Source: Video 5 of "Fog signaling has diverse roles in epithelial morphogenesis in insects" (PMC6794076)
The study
The authors study early embryos of the beetle Tribolium castaneum. They describe normal development by live imaging and test what the Fog signaling pathway, a secreted ligand and its receptor pathway known from Drosophila gastrulation, does in it, using RNAi knockdown.

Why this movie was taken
It is part of the description of normal development, before any knockdown. Four wildtype embryos are shown in a 2 x 2 layout, each mounted with its posterior pole towards the objective, so the view is end-on. Ventral is to the bottom. Embryos transiently express GAP43-YFP (shown green), a marker of cell membranes, from injected mRNA. Each frame is a maximum intensity projection of confocal sections. The printed clock runs from 0 to 150 min; the exact frame interval is not given for this movie (2 to 10 min in the methods). A scale bar is drawn at bottom right, but its length is not stated.

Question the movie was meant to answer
What do the cells and the cell sheet at the posterior pole do over this period, and how do the four embryos compare?

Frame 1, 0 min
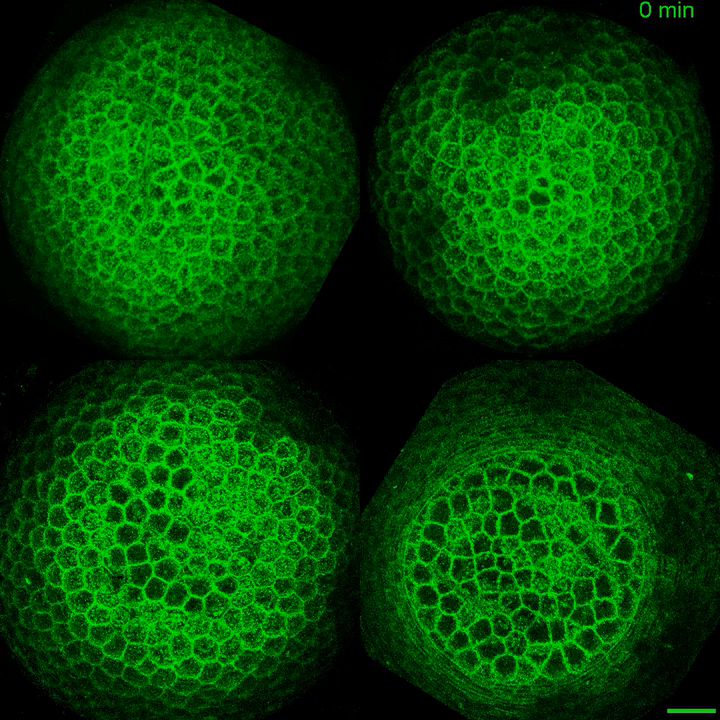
The system is the posterior pole of the early beetle embryo, where a single epithelial layer, the blastoderm, surrounds the yolk. From other work on Tribolium, this sheet divides into two main parts: an extraembryonic serosa, specified as an anterior cap, which flattens and spreads over the posterior pole (PMC7645651), and a germ rudiment, which gives rise to the embryo and amnion (PMC6047830). The pole viewed here should therefore start out as germ rudiment. It normally sinks in as a primitive pit, attributed to apical constriction (PMC11274815), and the amniotic fold then grows over it. In Drosophila, Fog signaling promotes such constriction. These wildtype embryos set the normal baseline.

At the start, the sheet is still a continuous, convex cap in all four embryos. GAP43-YFP outlines closely packed, roughly polygonal cells of broadly similar size, with no pit, fold or clearly stretched cells, so visible morphogenesis has not begun. Many cells also carry speckled signal inside their outlines, probably apical membrane projections or vesicles, while others look empty. This could reflect uneven apical surfaces or sectioning depth, so it does not yet show distinct fates. The fourth embryo's sharp cells end at a ring with concentric contours outside it; that ring probably belongs to the egg envelope rather than to the tissue, since cells continue beyond it, only fainter.

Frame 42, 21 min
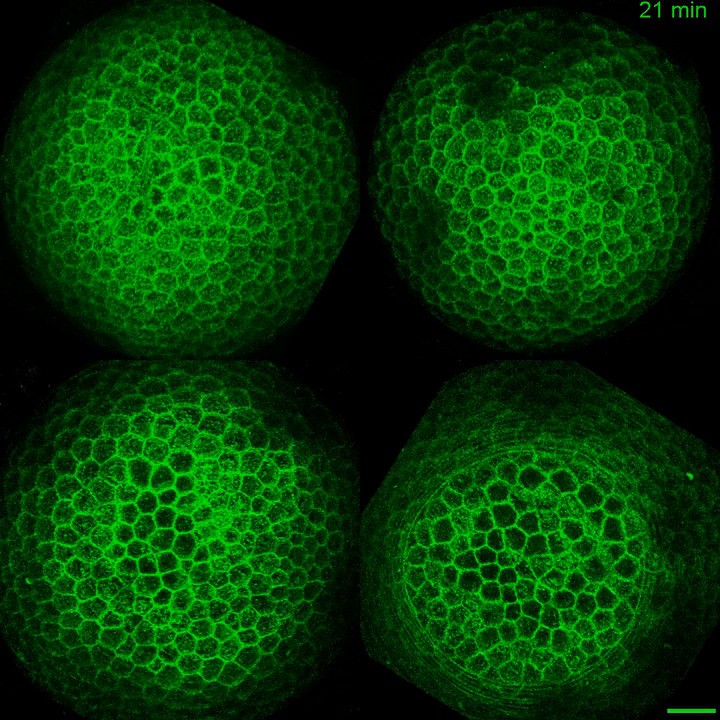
The blastoderm is still a continuous, convex epithelium in all four embryos, so the posterior has not begun to fold inward. The visible shape change is subtle: many cells, most clearly in the second and third embryos, go from rounded outlines to straighter-sided polygons that meet along shared edges. This probably reflects tightening lateral contacts and rising tension or packing as the sheet finishes organising into an epithelium, although GAP43-YFP marks membrane and does not report junctions or myosin. The sheet is not static, however. In the third embryo dorsal cells drift ventrally by about one cell diameter while cells ventral to the pole barely move, so tissue is already converging slowly on the pole. No group of cells shrinks its surface strongly, and no cells are clearly stretched.

The cells with empty-looking interiors also change. In the second embryo, the few at the pole disappear by about 15 min as neighbouring and central cells show speckled surfaces, whereas in the third and fourth embryos a patch persists. This favours the depth explanation over fate: the stack probably cuts these cells below their apical surface at the tip, and slight flattening or drift of the pole would bring that surface back into view.

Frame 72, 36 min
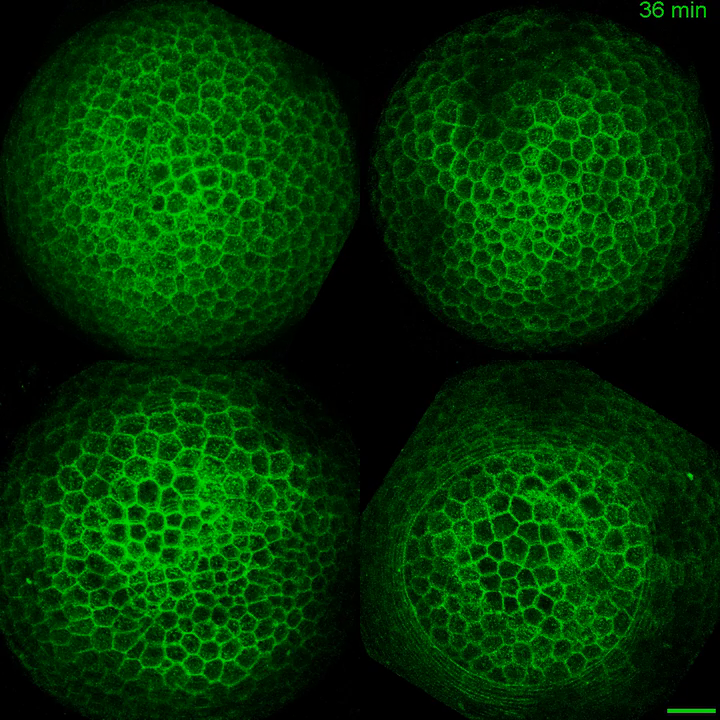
The sheet is starting to lose its uniformity along the dorsal-ventral axis, most readably in the second and third embryos. Dorsal cells there now show broader, well-defined polygonal faces, whereas many cells at and just ventral to the pole look smaller and more crowded, some narrowed along the dorsal-ventral direction. Because the serosa is specified as an anterior cap (PMC7645651), this is more likely a difference arising within the germ rudiment, between a condensing ventral part and broader dorsal cells that may be prospective amnion or dorsal ectoderm, than the serosal border itself. The difference is modest, with dorsal faces roughly a third to a half larger, and cell surfaces tilted on the curved pole could exaggerate it. The fourth embryo shows a milder version and the first almost none.

In the third embryo, cells also shift relative to the pole, dorsal ones faster than ventral ones, while empty-looking cells stay near the tip. That again fits an optical-depth effect better than a fixed fate.

All four sheets remain without a pit or fold. The crowding is therefore planar so far, and could reflect contraction, intercalation or cells being pushed together. In a subapical view of another wildtype pole from the same study, the authors report both pulsatile constriction and intercalation, so more than one of these may act here.

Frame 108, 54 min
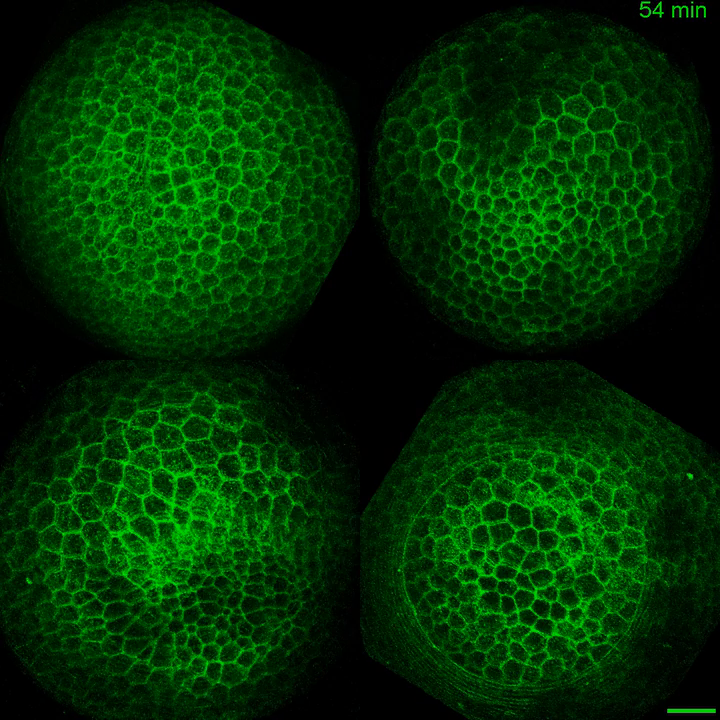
The germ rudiment is now condensing in earnest, and in the third embryo the sheet is beginning to bend inward. There, broad dorsal cells enlarge and shift ventrally toward the pole, while cells ventral to it become small, narrow or drawn out toward the crowded region. From about 45 min, a dense band of partly overlapping outlines separates these two populations, and the tissue just ventral to it dims. A midline section of this same embryo, shown elsewhere in the study, confirms what the projection only suggests: the ventral cells have become taller than the dorsal ones, and by 54 min they sit behind a shallow step, the forerunner of the primitive pit. No clear opening or covering fold is visible.

The second embryo shows the same dorsal-ventral size contrast, with tightly packed cells ventral to the pole but no evident lip. The fourth shows milder crowding, and the first remains nearly uniform, so the embryos probably differ in stage or orientation. Apical constriction could contribute to the crowding, as could compression by the advancing dorsal sheet; the taller ventral cells fit either.

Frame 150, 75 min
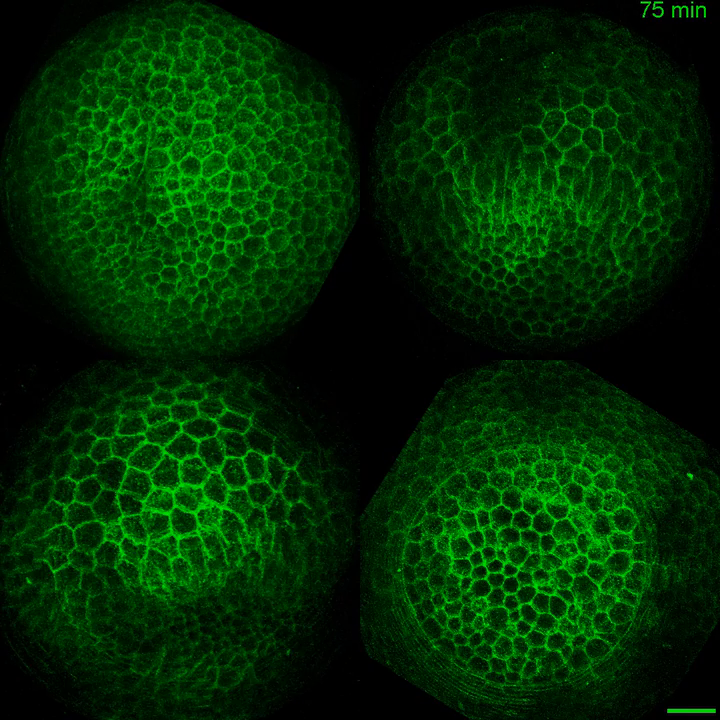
The posterior sheet is now folding in the second and third embryos. In the third, large dorsal cells keep moving ventrally across the pole as a coherent sheet, largely keeping their neighbours. They travel about four cell diameters over this interval, yet the lip they approach advances by only about one or less, so cells must be closing up there or rolling over it. In front of the lip the small ventral cells dim and are progressively lost from view. A midline section of this embryo shows why: the ventral sheet has sunk away from the egg envelope, joined to the dorsal sheet by a sloping wall. The germ rudiment is sinking as a pit, but nothing covers it yet.

In the second embryo, outlines between the broad dorsal and crowded ventral cells become drawn out dorsal-ventrally from about 60 min. The epithelium there has probably tilted steeply, so lateral membranes are seen side-on, though real cell stretching could contribute.

The first embryo lags. Tissue just ventral to the pole begins to dim from about 66 min, which may be the start of its depression; the straight dark line beside it is a fixed crease, probably in the envelope, under which the cells move. In the fourth, cells near the pole become smaller without folding, consistent with condensation or apical constriction before bending.

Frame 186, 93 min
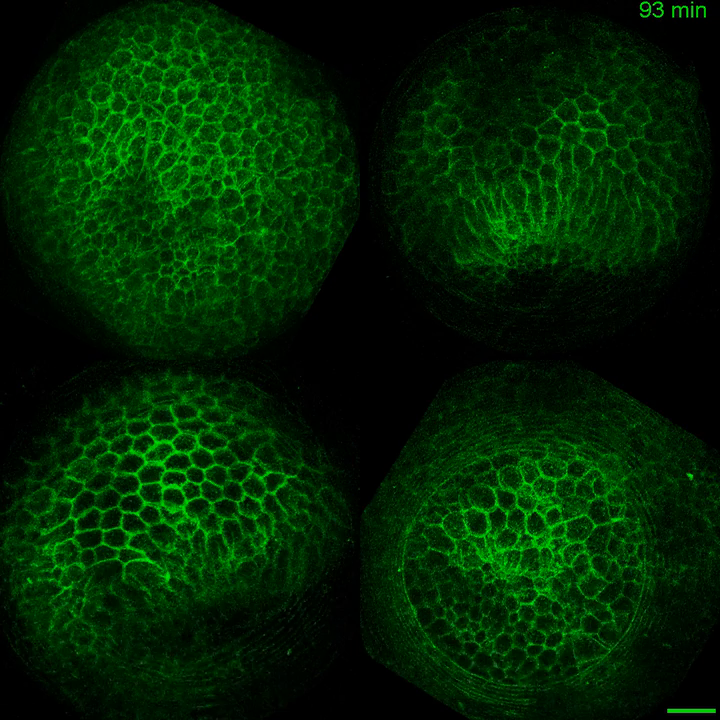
The germ rudiment is sinking from the posterior surface, and all four embryos now show signs of bending. In the second embryo, the small cells disappear row by row, the most ventral first, and from about 80 min the edge of visible tissue retreats toward the pole until it meets the fan of drawn-out membranes as a sharp border at 93 min. The fan itself shifts ventrally by only about one cell diameter. Withdrawal of the ventral tissue therefore accounts for most of the loss, rather than a fold advancing over it.

In the third, dorsal cells still travel ventrally as a coherent sheet, but they shorten dorsal-ventrally and close up on a lip that stays almost in place. Membranes converge there on a bright focus from about 78 min, which moves more slowly than the cells behind it and ends beside a curved edge. A midline section of this embryo shows one continuous layer curving over the lip and down into a deepening pit, so cells are turning inward at the lip rather than piling up in layers.

The fourth embryo, previously unfolded, develops a band of overlapping outlines between large dorsal and small ventral cells from about 84 min, resembling the third embryo's earlier state. In the first embryo, the dim zone ventral to the pole broadens into a depression.

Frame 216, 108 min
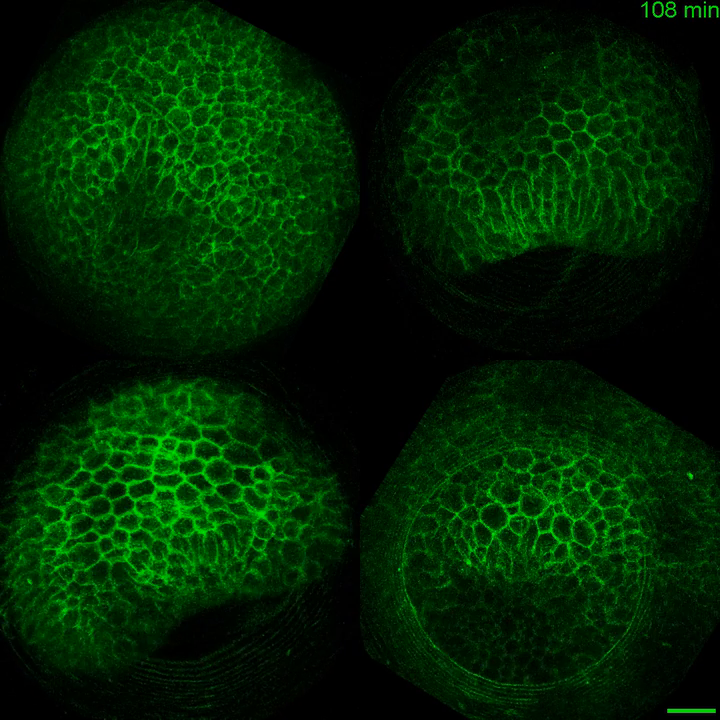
The germ rudiment is sinking out of reach below the posterior surface, leaving the overlying epithelium as a clear lip. In the second and third embryos, the tissue ventral to the lip is lost to a dark hollow, complete by about 96-99 min, and by 108 min its edge is smooth and concave, as expected of an epithelium under tension. The second embryo's edge draws slightly dorsally at its centre, in keeping with continued tissue withdrawal.

In the third embryo, dorsal cells still shift ventrally and the bright focus disperses. Overlapping outlines spread through its dorsal sheet, but a midline section of this embryo shows a single layer of tall, tightly packed cells there, so these are tilted membranes at different depths and not stacked tissue layers. The same section shows the pit as an open space between the egg envelope and the sunken ventral wall.

The fourth embryo's small ventral cells dim together but stay recognisable, so they are sinking rather than disappearing. Membranes fan out at its lip, as in the second embryo earlier. The first embryo's depression widens, with stretched outlines along its rim. All four therefore bend, at different times.

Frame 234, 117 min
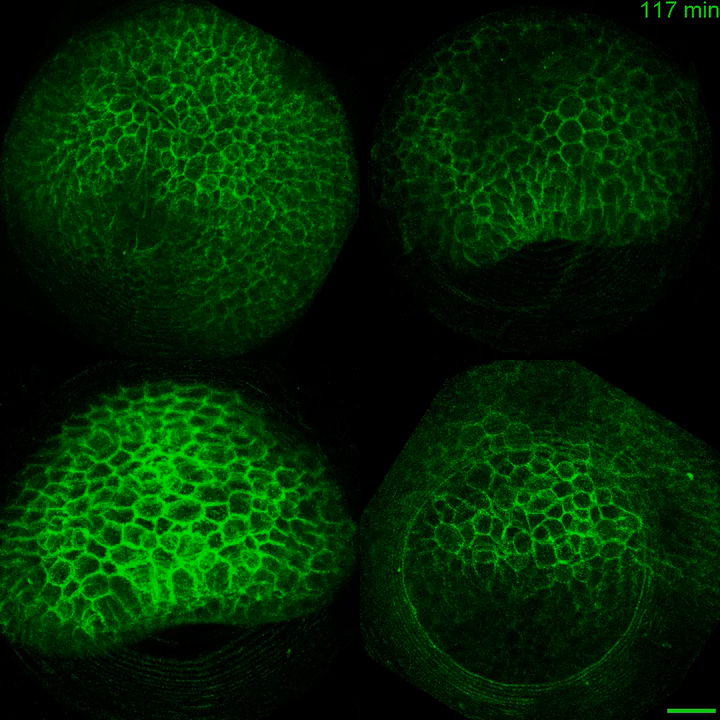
The amniotic fold is extending ventrally, now clearest in the third embryo. Its dorsal sheet speeds up from about 114 min, the lip advances after standing almost still since about 75 min, and the dark hollow narrows. Broad cells now occupy the zone just behind the edge where drawn-out, overlapping outlines lay at 108 min, consistent with dorsal epithelium feeding the fold. A midline section of this embryo shows a true fold by 117 min: the sheet turns sharply at the lip and runs back inside the egg. GAP43-YFP also brightens across this sheet, which remains one layer in section; its cells are tightly packed and the lip has swung close to the objective, which probably explains the brightening better than new reporter.

The second embryo's edge barely moves, yet the fan of stretched outlines shortens and polygonal faces appear near one side of the lip. This favours cells changing tilt as the sheet rolls over permanent stretching.

In the fourth embryo, the small ventral cells fade almost completely as large dorsal cells shift ventrally and its lip fan disappears, so the germ rudiment probably sinks further. The first embryo's depression extends ventrally and dims, but no comparable overhanging lip has formed.

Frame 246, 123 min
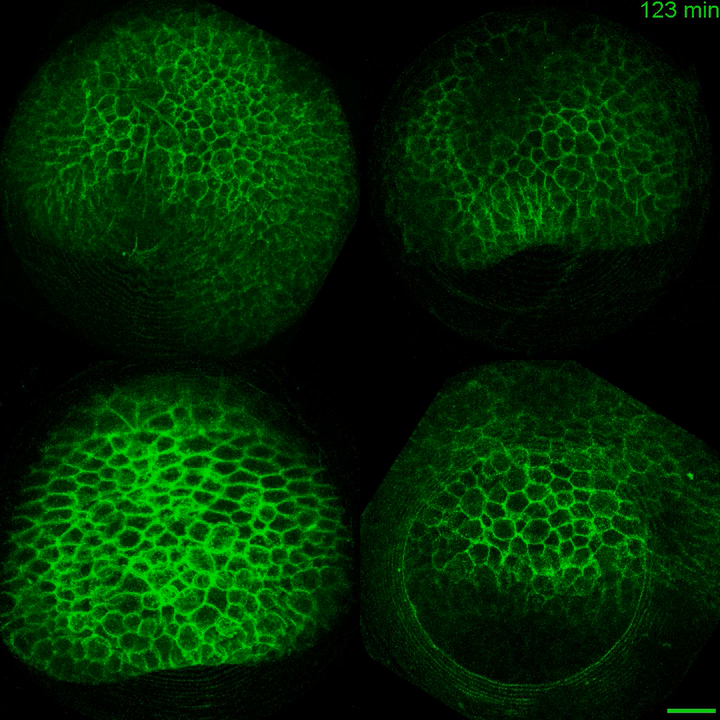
The amniotic fold is rolling ventrally over the hollow in the third embryo, and faster than in the previous interval. Its dorsal sheet moves as a unit, the lip advances by about a cell diameter every 3 min, at much the same pace before and after 120 min, and the visible hollow shrinks to a sliver. The drawn-out outlines behind the lip give way to polygonal faces almost up to the edge, while new cells enter from the dorsal side. This supports whole-epithelium movement and changing tilt; stretching of rim cells alone would not bring in new cells. Pulling by the sinking germ rudiment and pushing from the spreading serosa both remain possible.

In the second embryo, the lip barely moves, yet dorsal cells keep sliding toward it and the fan of stretched membranes becomes prominent again, so cells are probably still entering a steep rim and passing over it. The fourth embryo's dorsal cells edge ventrally over its dim hollow, without a sharp lip. The first's depression darkens ventrally, and outlines along one flank look more drawn out, suggesting that bending there is continuing.

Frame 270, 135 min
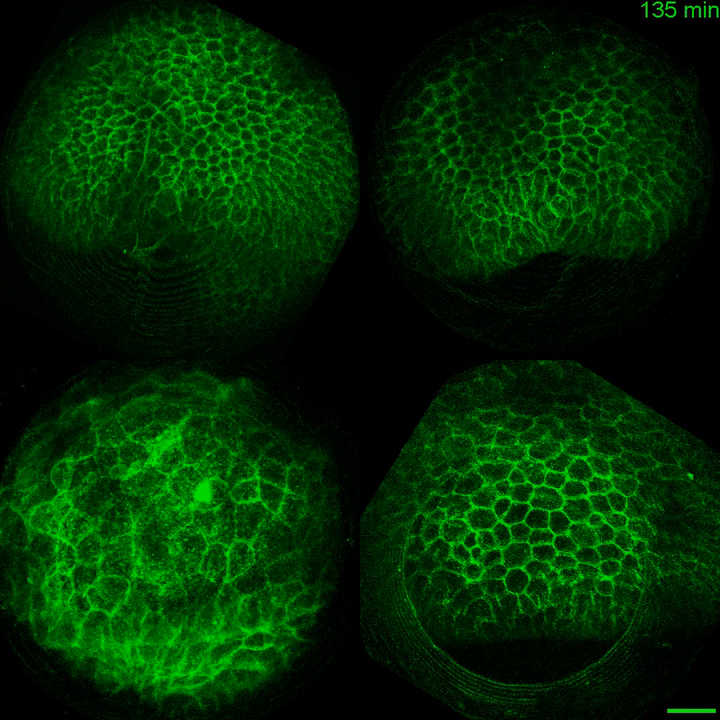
The dorsal epithelium of the third embryo is now sweeping over the pole, and a distinct boundary between two cell types travels with it. The hollow is gone by about 129 min as the lip passes over it. Behind the small, strongly outlined cells, much larger, thin-outlined cells with speckled surfaces enter from the dorsal side by 126 min and cover most of the posterior by 135 min. A fairly straight line of membrane separates the populations and passes the pole at about 131 min, with drawn-out cells near it. This fits spreading serosa following germ-rudiment or amnion tissue around the pole, and a midline section of this embryo shows the layer behind the border thinning sharply, as expected of squamous serosa. In other work, myosin accumulates at this serosa-embryo boundary as it stretches round the posterior pole (PMC7645651), so the straight border is probably such a cable, although membrane label does not report it.

The fourth embryo's sheet also shifts ventrally and gains a sharp lip over its narrowing hollow. The second's lip barely moves while its stretched outlines become more polygonal and its dorsal cells keep arriving. In the first, ventral tissue dims further beyond the depression.

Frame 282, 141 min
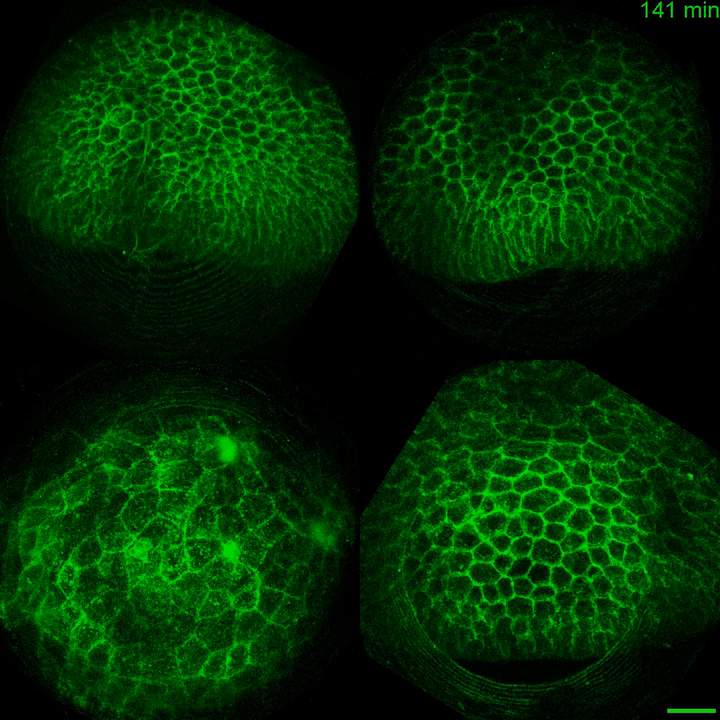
The serosa now covers almost the whole posterior of the third embryo, while the sheets that lag behind it accelerate in the same ventral slide. In the third embryo, large, thin-outlined cells keep moving ventrally at a fairly steady pace and bring bright foci of unknown origin with them. The crowded, drawn-out outlines ahead of them shrink to a narrow ventral rim by 138 min and are mostly out of view by 141 min. The border has therefore passed round the pole, probably carrying the amniotic fold onto the ventral side, although closure cannot be seen from here.

In the fourth embryo, dorsal rows shift ventrally together and the lip narrows its hollow. Its dorsal cells, like the second embryo's, now move about twice as fast as at 120 min. The second embryo's lip, nearly still before, now advances at its centre, so its notch shallows as cells enter from the dorsal side and rim outlines lengthen. The first embryo's ventral flank dims behind a broad rim of drawn-out cells, resembling the second embryo earlier. This supports one shared sequence with staggered timing.

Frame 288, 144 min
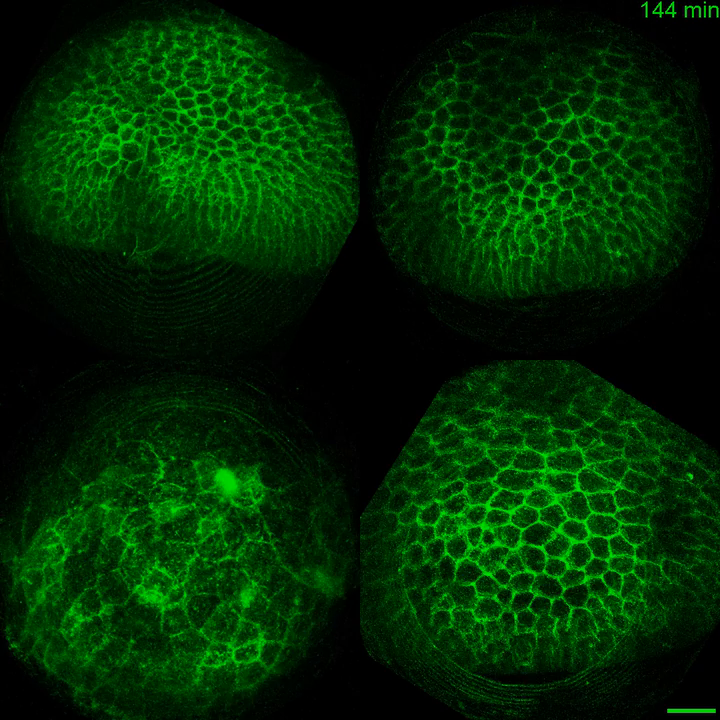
All four posterior epithelia are now sliding ventrally at a marked pace. The first embryo remains the slowest but is speeding up: its cells move as a group and its stretched rim ends in a sharper edge. A star-shaped mark near that edge and the crease beside the pole both stay put as cells shift, so this is tissue moving beneath the envelope rather than drift of the mount.

In the second embryo, the lip advances across its width, the notch flattens into a gently convex edge, and the hollow narrows to a crescent. The fold is probably now rolling over the space left by tissue that withdrew earlier. The fourth embryo's hollow narrows to a sliver as intact cell rows approach it.

The third embryo's serosa keeps pace with the second and fourth sheets, carrying the bright foci along. Outlines entering dorsally are faint and sparse, as expected of large, flattened cells, though focal depth could contribute. Traction from the ventral fold and active serosal spreading both remain possible.

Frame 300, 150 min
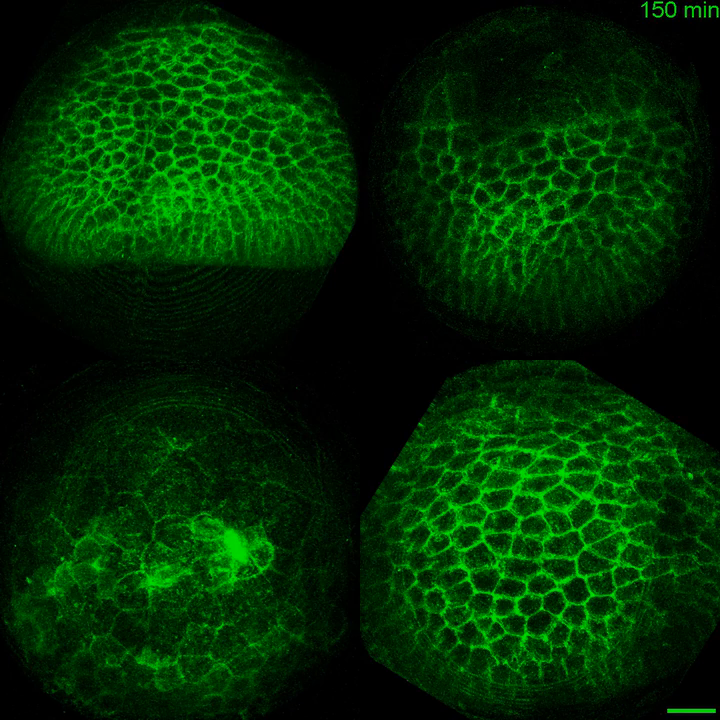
The second embryo's serosa now enters the posterior view and moves toward the pole, repeating what the third did about 23 min earlier. Its fold lip advances and passes out of view ventrally. A nearly straight membrane border enters dorsally by about 147 min and has moved well ventrally by 150 min, though still short of the pole, with faint, large cells behind it and smaller, strongly outlined ones ahead. A second embryo with this border, travelling with the cells, makes it a consistent tissue boundary rather than one embryo's quirk. The broad dorsal cells now ahead of the border are therefore probably germ rudiment or future amnion.

In the fourth embryo, the hollow is gone by 147 min as intact rows roll over it, and its dorsal cells become wider across the axis, as the third's did just before its border appeared. The first embryo's sheet slides fastest yet, and its lip straightens as it passes beneath the stationary star-shaped mark, still with open hollow ventral to it. The third embryo's thin-outlined serosa continues ventrally with its bright foci.

All four thus share bending, a hollow and a rolling lip at different times; serosal cover is seen only in the third embryo and, beginning, in the second. Final closure remains out of view.

